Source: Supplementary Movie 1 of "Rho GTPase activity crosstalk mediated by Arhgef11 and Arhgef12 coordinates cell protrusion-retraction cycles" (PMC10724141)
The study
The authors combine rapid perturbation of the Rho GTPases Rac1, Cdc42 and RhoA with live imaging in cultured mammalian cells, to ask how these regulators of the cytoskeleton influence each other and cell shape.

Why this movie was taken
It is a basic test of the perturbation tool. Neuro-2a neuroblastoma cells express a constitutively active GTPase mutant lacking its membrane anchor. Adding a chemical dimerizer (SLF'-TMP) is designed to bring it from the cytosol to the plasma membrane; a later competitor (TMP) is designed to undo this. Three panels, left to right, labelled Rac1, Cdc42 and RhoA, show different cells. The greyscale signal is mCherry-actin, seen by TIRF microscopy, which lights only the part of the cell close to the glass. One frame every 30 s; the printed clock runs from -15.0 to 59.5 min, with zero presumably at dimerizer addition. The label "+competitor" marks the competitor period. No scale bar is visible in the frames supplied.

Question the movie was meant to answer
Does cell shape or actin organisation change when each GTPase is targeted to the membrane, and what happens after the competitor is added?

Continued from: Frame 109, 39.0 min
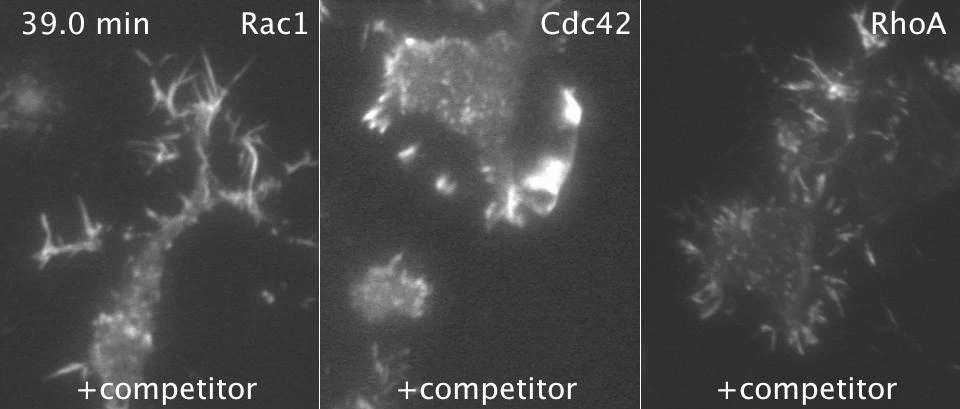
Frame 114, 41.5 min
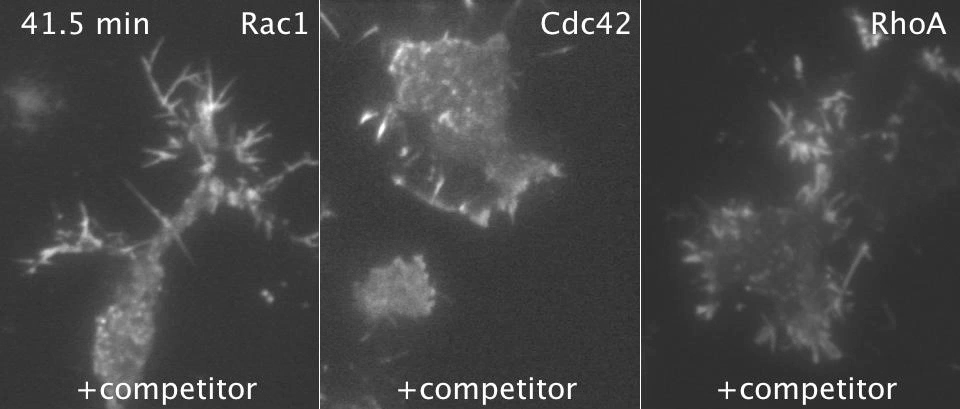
The RhoA cell completes its recovery: by 41.5 min its base covers its baseline area or more, with the withdrawn flank back at its starting position and new spread membrane among the lower spikes. A compact edge lobe forms briefly at 40.5 min. Contraction under dimerizer and re-spreading within about 11 min of TMP together are strong evidence that recruited RhoA drove the shrinkage, though in one cell.

The Cdc42 cell dismantles its dense terminal actin within about two minutes and settles into a dimmer, speckled contact, strengthening the case for recruited Cdc42 loss. The arc joining its two clumps disappears by 40.0 min. The upper clump dwindles to a spiky tuft and then vanishes, while the tip clump thins until, by 41.5 min, a dim base runs unbroken from the upper patch into the tip. The adherent area persists as the dense network goes, which argues against simple detachment. Protrusion is not abolished: a ribbed fan grows beside the upper patch by 40.5 min but collapses within 30 s, and a thin arc reconnects the lower foci, probably as a tensed edge.

The Rac1 cell still makes straight bundles rather than a sheet. Its side branch relinks to the neck, where new spikes emerge.

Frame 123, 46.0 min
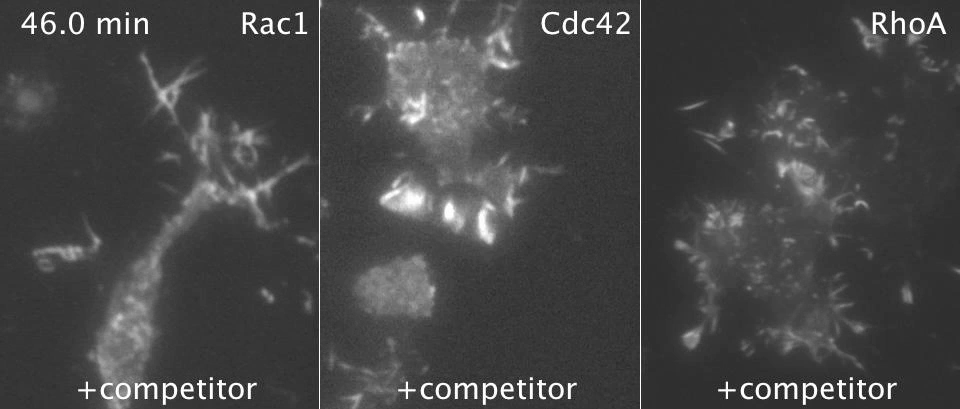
The Cdc42 cell reignites dense actin assembly along its lower margin 12-16 min after TMP. The thin arc I called a tensed edge thickens by 42.0 min, carries an intense patch by 43.0 min and becomes a ribbed band by 44.0 min, then splits into three clumps by 46.0 min. Its capacity for Arp2/3-like waves thus outlasts the competitor. Endogenous GTPases are the likelier source, since in a companion recording from this study a recruited Rac1 mutant had mostly left within about 6 min of competitor, but residual Cdc42 is possible. My reading of the 41.5 min loss as strong evidence of Cdc42 release was premature. Meanwhile the speckled base narrows and thins toward the tip, probably lifting, and spikes sprout from the upper patch.

The Rac1 cell continues toward a spiky, slender form: neck spikes disappear by 43.5 min, the neck narrows, and the side branch loses its visible link and shortens. No sheet returns, which fits sustained loss of Rac1-driven branching.

The RhoA cell stays spread at or above its baseline area, its base dim with scattered foci, as in a relaxed, flattened cell. A compact ribbed lobe forms above it by 44.5-46.0 min.

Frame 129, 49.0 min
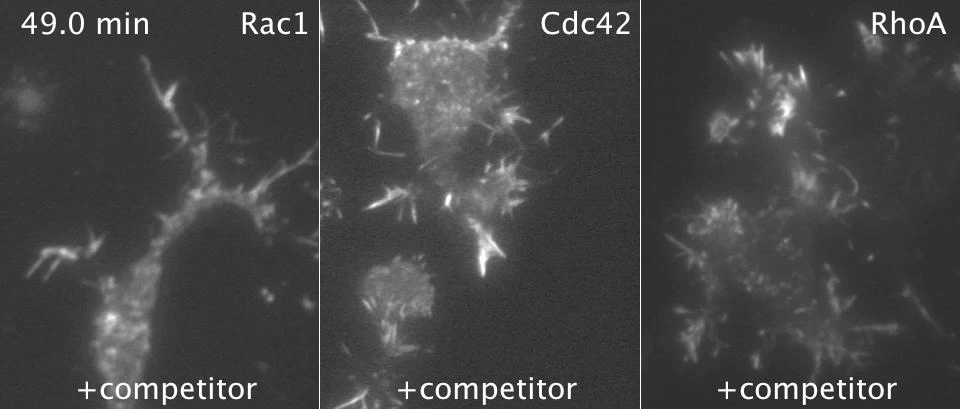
The Cdc42 cell switches its lower margin from dense, sheet-like actin to straight bundles, mostly within 30 s. The three clumps persist at 46.5 min, but by 47.0 min only short bundles remain there, and spikes then multiply along its flanks. Rapid loss of branched actin, leaving formin- or fascin-supported bundles, could explain this. Residual or endogenous Cdc42 might still support them, though the wave could simply have ended. Assembly is not finished: one bundle forks into a compact, dense wedge by 49.0 min. The upper patch gains a straight, beaded actin edge from 48.0 min, probably tensed between anchored corners, and the lower patch grows a bundle tuft.

The Rac1 cell loses the tufts around its hub and keeps thin, spiky branches, again without a sheet. Its body broadens into the neck from 48.5 min, so it is not steadily becoming more slender.

The RhoA cell remains fully re-spread and edged with spikes, while its ribbed lobe frays by 47.0 min and bundles beyond it gather into dense clusters. Local assembly keeps changing without any renewed contraction.

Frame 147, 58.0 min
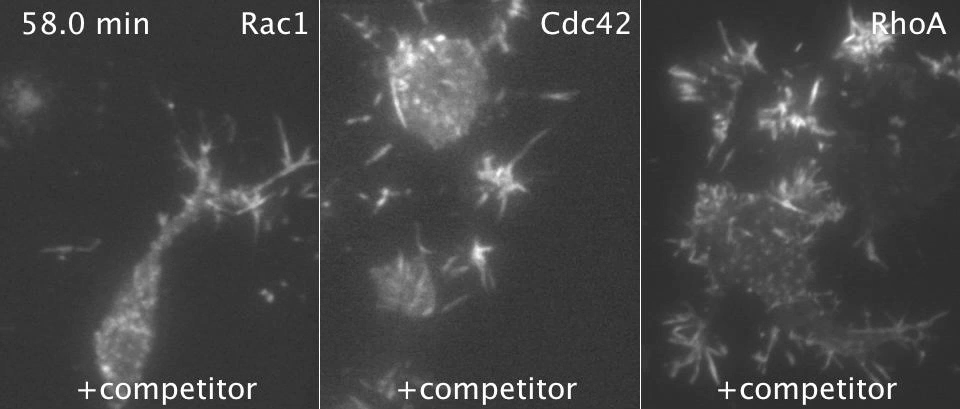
The Cdc42 cell makes one more burst of dense actin, then withdraws its connected sheet into a form much like its baseline. The wedge at the tip opens into an intense curved fan by 50.5 min, probably driven by endogenous GTPases this long after TMP, but shrinks to a thin stalk by 52.0 min. The tapered base then clears from the tip upward: bundles gather at its narrowing end at 53.5 min, a curved actin edge closes it off by 55.0 min, and a rounded speckled patch stands among star-shaped foci by 58.0 min. This gradual loss is compatible with reversal of recruitment but comes nearly half an hour after TMP, so the cell's own dynamics may set its timing. Thin connections may persist above the TIRF layer.

The Rac1 cell still builds no sheet. Its upper branch thins and largely disappears after 53.5 min, its hub grows short spikes, and the body's broadening into the neck reverses.

The RhoA cell keeps its regained footprint near or above baseline and restores the speckling of its base. Its spread lower flank narrows into a spiky, branched process that reaches outward from about 50 min. Such protrusion fits a cell released from RhoA-driven tension.

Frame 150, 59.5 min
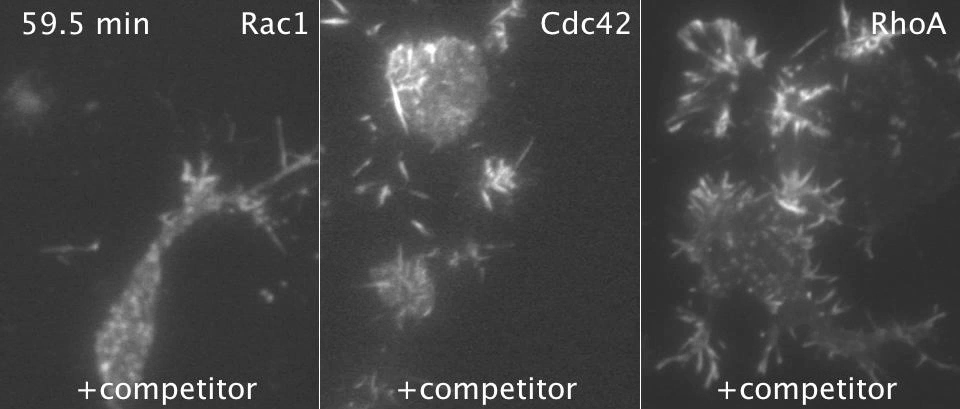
The cells end the movie with fast local actin turnover but no return of the large sheets seen after recruitment. In the RhoA panel, scattered bundles beyond the base open into a ribbed fan at 58.5 min, gain a curved front by 59.0 min, then separate into radial bundles within 30 s. Brief branched assembly, probably under endogenous Rac1 or Cdc42, could fill between bundles and then collapse. The base sprouts longer spikes and stays spread at about its original area, roughly twice its size under dimerizer, so in this cell the shrinkage was reversed.

The Cdc42 cell keeps separate, rounded speckled patches. Its lower star-shaped focus breaks up, spikes sprout from the lower patch, and bundles build up inside the upper patch's edge, without a connecting band. The Rac1 cell condenses its hub into a compact tuft above a slender neck.

The Rac1 and Cdc42 cells end near their spiky baselines and the RhoA cell near its baseline spread, which supports reversible recruitment effects. RhoA's contraction and recovery stand out most clearly from spontaneous remodelling, but one cell per GTPase cannot establish cause alone.

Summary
Rho GTPases direct where actin is built and tensed at the membrane. These locked-active mutants should act there only once the dimerizer carries them. Before that, the cells already remodelled bundles and spiky fans, presumably through endogenous GTPases. From about 2 min after dimerizer, the Rac1 cell grew sheets, which settled by 11.5 min into a lamellipodium-like end that repeatedly ruffled and rebuilt. The Cdc42 cell formed ribbed fans, then a rim of dense actin along much of its margin (20-31 min), with segments assembling and collapsing out of step. Both suggest Arp2/3-branched assembly alongside bundles. The RhoA cell did the opposite: its base shrank from about 4-5 min, fell to around half its area by 10 min and stayed small until TMP. After TMP at 30 min, the Rac1 cell kept straight bundles but rebuilt no sheet. The Cdc42 rim fragmented by 39 min, flared again at 44 and 50.5 min, and withdrew by 58 min. The RhoA base re-spread from 33 min and regained its original area by about 41 min.

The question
Yes, in these cells. Each recruitment is followed by its own change: a broad terminal sheet for Rac1 (11.5 min against -15.0), a near-continuous rim for Cdc42 (24.5 and 29.0 min), and contraction for RhoA (11.5 and 29.0 min). RhoA's shrinkage is far outside its baseline variation, its base brightened rather than dimmed as it shrank, and it reversed within about 11 min of competitor, so I read it as reversible contraction, probably through ROCK and myosin; lost adhesion may contribute. In other work, Neuro-2a cells round up when Rho signalling rises, and blocking myosin II prevents this (PMC4179426). After competitor, the Rac1 cell returns to thin, spiky branches (39.0, 59.5 min), and the Cdc42 cell to separate speckled patches (59.5 min), slowly and with relapses. The movie shows one field per GTPase, without recruitment signal, anchor-only or vehicle controls, and all three cells jump as dimerizer is added, so causation is supported, not proven.

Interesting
First, Cdc42-cell margin segments assemble and collapse out of step (24-31 min), suggesting excitable actin waves with delayed inhibition. I am fairly confident of the cycling, less of the mechanism, and the segments keep no fixed phase. Active Cdc42 also drives lamellipodia in melanoma cells, largely through the WAVE complex (PMC9511706), so these sheets may run through endogenous Rac. A Rac sensor in this cell, plus the Arp2/3 inhibitor CK-666, would test it.

Second, that cell makes dense bursts 14 and 20 min after TMP. In a companion recording from this study, a recruited Rac1 mutant mostly left within about 6 min of competitor, so endogenous GTPases are likelier than residual mutant, if Cdc42 behaves alike. Imaging the tagged Cdc42 mutant alongside actin would separate these.

Third, the RhoA cell re-spreads through tufts and spikes, briefly to or beyond its baseline area (41-49 min), and later grows a branched process. Releasing RhoA may lift inhibition of endogenous Rac1 or Cdc42, a rebound. I am confident of the re-spreading, much less of a true overshoot. Rac1 and Cdc42 sensors during repeated recruitment and release, with and without ROCK inhibition, would test it.

